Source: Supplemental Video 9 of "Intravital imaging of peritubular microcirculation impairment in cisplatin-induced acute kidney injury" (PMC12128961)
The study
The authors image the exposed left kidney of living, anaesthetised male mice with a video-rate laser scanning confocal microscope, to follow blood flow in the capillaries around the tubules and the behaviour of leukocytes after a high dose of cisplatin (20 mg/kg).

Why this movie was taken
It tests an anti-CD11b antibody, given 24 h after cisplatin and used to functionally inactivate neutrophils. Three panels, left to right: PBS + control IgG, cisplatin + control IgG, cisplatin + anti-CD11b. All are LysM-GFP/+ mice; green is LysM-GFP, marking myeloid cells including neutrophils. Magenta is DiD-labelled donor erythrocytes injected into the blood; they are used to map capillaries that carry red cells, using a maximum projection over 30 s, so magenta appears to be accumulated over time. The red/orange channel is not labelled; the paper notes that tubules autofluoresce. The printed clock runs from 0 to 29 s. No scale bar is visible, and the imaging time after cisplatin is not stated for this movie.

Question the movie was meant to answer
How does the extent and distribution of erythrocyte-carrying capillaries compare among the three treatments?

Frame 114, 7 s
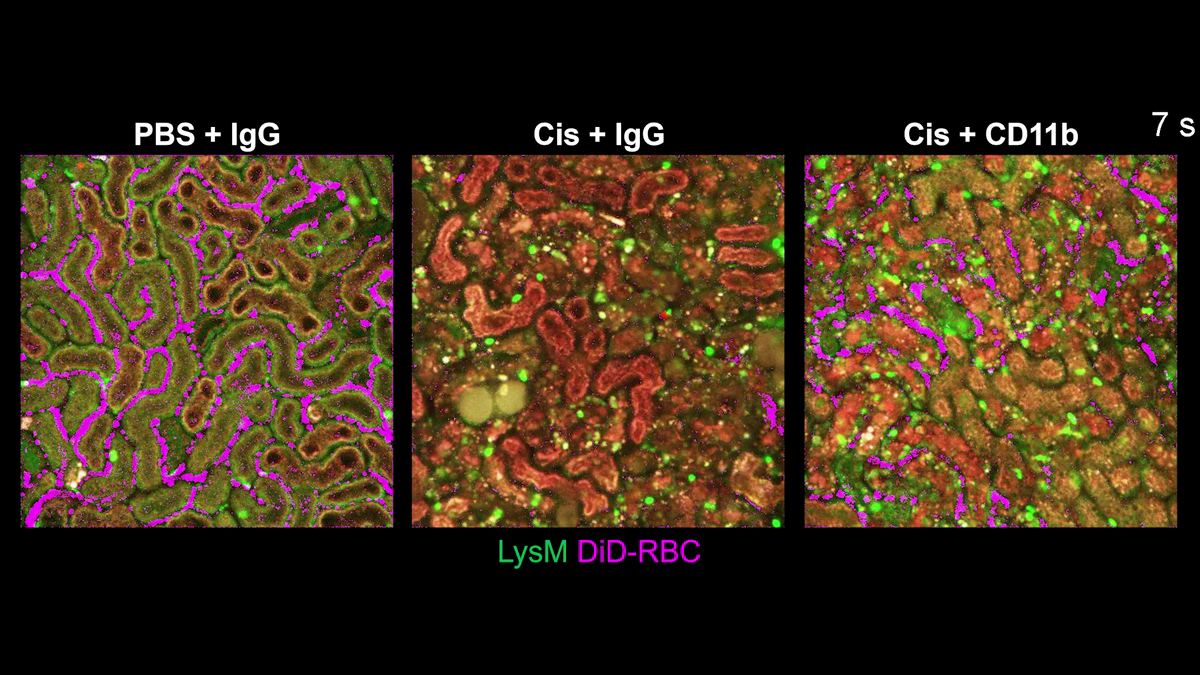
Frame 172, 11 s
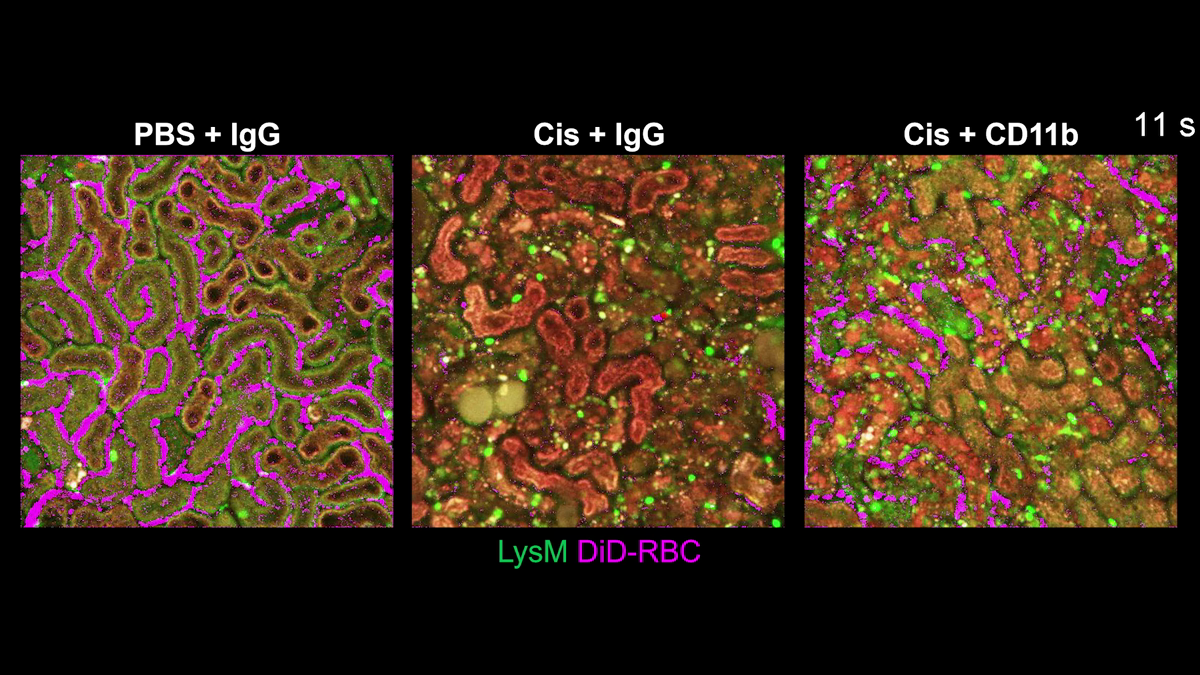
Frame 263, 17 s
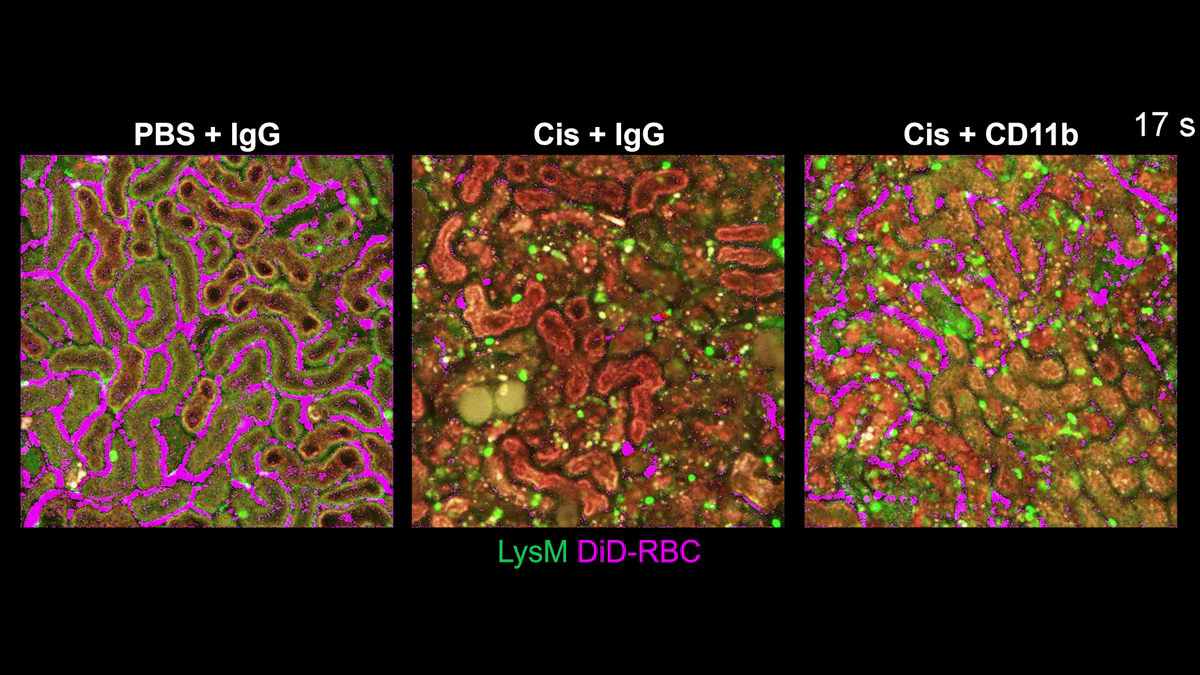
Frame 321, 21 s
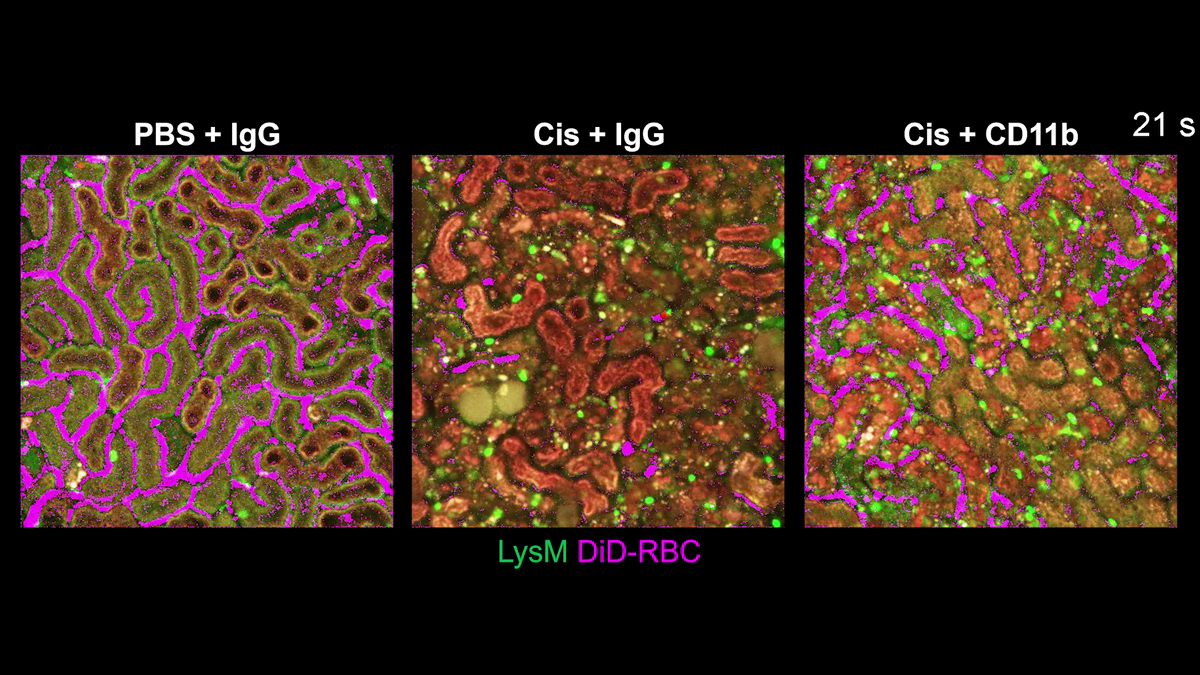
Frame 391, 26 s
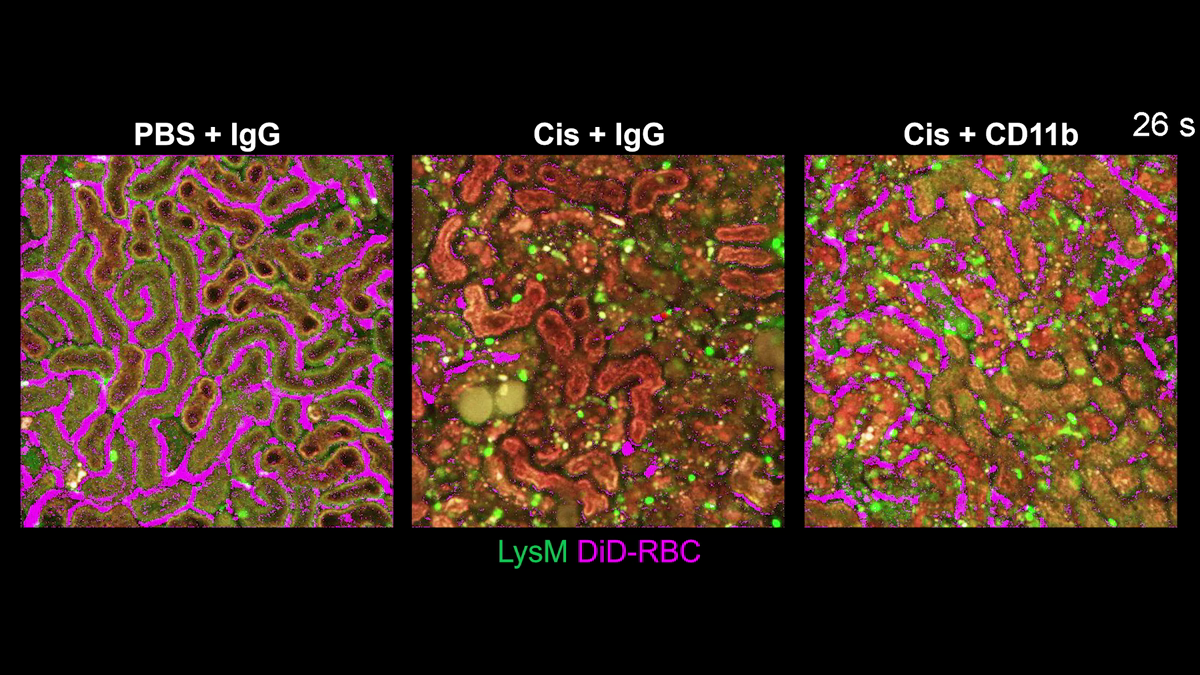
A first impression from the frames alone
Red cells pass beside the more damaged-looking tubules, while neater, compact tubules stay nearly unmarked. Seen: after accumulation starts at 4 s, most DiD tracks run beside mottled, granule-filled tubules. The compact lower-right tubules, with more even epithelium and little debris, gain few tracks up to 29 s, and few LysM-GFP cells sit among them. This is opposite to the simple expectation that local epithelial damage, or local myeloid cells, goes with lost red-cell supply. Inference: closely packed, swollen tubules may squeeze the slits between them, whereas tubules that have shed cells may take pressure off their capillaries. Alternatively, the compact region may have a different, constricted feeding arteriole, contain another tubule segment, or have its capillaries out of focus. It might also be underperfused tissue that received less cisplatin and fewer leukocytes. One field cannot separate these.

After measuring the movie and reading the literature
Red cells miss one neat tubule patch
In one cisplatin-injured mouse kidney field given anti-CD11b, red cells largely miss one patch of neat tubules while running beside debris-filled ones, much as the paper already reports for untreated cisplatin kidneys, though in this field it is one patch and not a general rule.

First, what went against the finding. In this field the link between neat tubules and missing red cells rests on one patch: without the lower-right area, granularity hardly predicts coverage (rho -0.01 to 0.18). Only 1 of 2 compact zones is poorly marked; the upper rods have 83% of their slit length marked. The same movie's cisplatin + IgG field shows no relation, though few red cells run there. Segment identity, the key to any explanation, cannot be tested here, because the field has no segment marker.

What is seen is one real deficient patch. Red cells cover 3.9% of the lower-right compact area and 14.5-17.6% of three mottled zones. Slits in the patch are visible and of similar contrast, and the panel does not drift, so focus and motion are unlikely causes. Coverage creeps upward to the end, so flow is sparse, not shown to be absent. Myeloid cells are not clearly scarcer than on the well-marked right side.

The paper already contains the main point. It reports that after cisplatin, strongly autofluorescent tubules are proximal S2 and keep their capillary flow, while capillaries near S1 fail, supported by filtered dextran and OAT1. The same granularity measurement agrees in 3 of 3 Cis96 fields without anti-CD11b, in Videos 1, 2 and 5. It is weak or inconsistent at 24-72 h and absent in those movies' PBS panels. My crude colour proxy for OAT1 in Video 3 did not reproduce the link, and Video 8 was unreliable.

I therefore favour segment identity at about 55%. A single constricted territory is a serious rival at about 30%, since the deficit is contiguous; pericyte constriction of cortical capillaries is known after ischaemia. Squeezing by swollen tubules is unlikely: slits are only slightly narrower, and the paper measures falling tubule area. The cause is untested in every case.

Figure 5E prints this very field, and both its track and perfusion panels show the gap without comment. One sentence about Figure 3A says flow concentrates near S1, contradicting the rest of the paper; it reads as a slip. What remains unreported is whether anti-CD11b restores flow unevenly. That rests on 1 of 2 fields and would need segment-labelled fields from several mice.

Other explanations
1. One vascular territory, with a constricted feeder or constricting pericytes, whatever the segment: about 30%. For: one contiguous patch carries the whole relation; compact rods elsewhere are served; Video 1 Cis72 shows a contiguous unperfused band. Against: granularity tracks perfusion in 3 of 3 Cis96 fields. It could also be how the segment difference arises.
2. Packed, swollen tubules squeezing slits: about 7%. For: slits slightly narrower, 4.35 against 4.5-4.9 px. Against: slits remain visible, compact rods are well marked, and the paper finds tubule area falling.
3. Focus or display: about 5%. For: single plane, no plasma dye here, processed maximum projection. Against: similar slit contrast, no drift, and the published track panel has the same gap.
4. Too few labelled cells in slow flow: about 3%. For: coverage still rising near the end.

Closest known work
PMC12128961 (opened; the source): same association of preserved flow with autofluorescent S2 and lost flow with S1 after cisplatin, with segment markers. Left over: it makes no segment analysis after anti-CD11b.

PMC8947765 (opened, passages): after ischaemia, cortical peritubular capillaries constrict near pericytes and perfused length falls while arterioles are unaffected. Same kind of capillary-level loss; different injury; no S1/S2 sorting in the passages read.

PMC9953191 (search opening only): review of renal microcirculation in ischaemic injury.

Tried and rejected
Texture as a general predictor in this field: rejected, since the relation vanishes without the lower-right patch. Red/green ratio as zone marker: too similar, 1.19-1.31. Focus and drift: not the explanation. Video 8 as a repeat: dropped, because its PBS panel failed as a negative control early. First Video 1 scoring merged panels and was discarded; redone per panel. Video 3 OAT1 colour proxy: came out null or opposite. Tests that cannot be run here: segment marker, z-stack and plasma dye in this field.

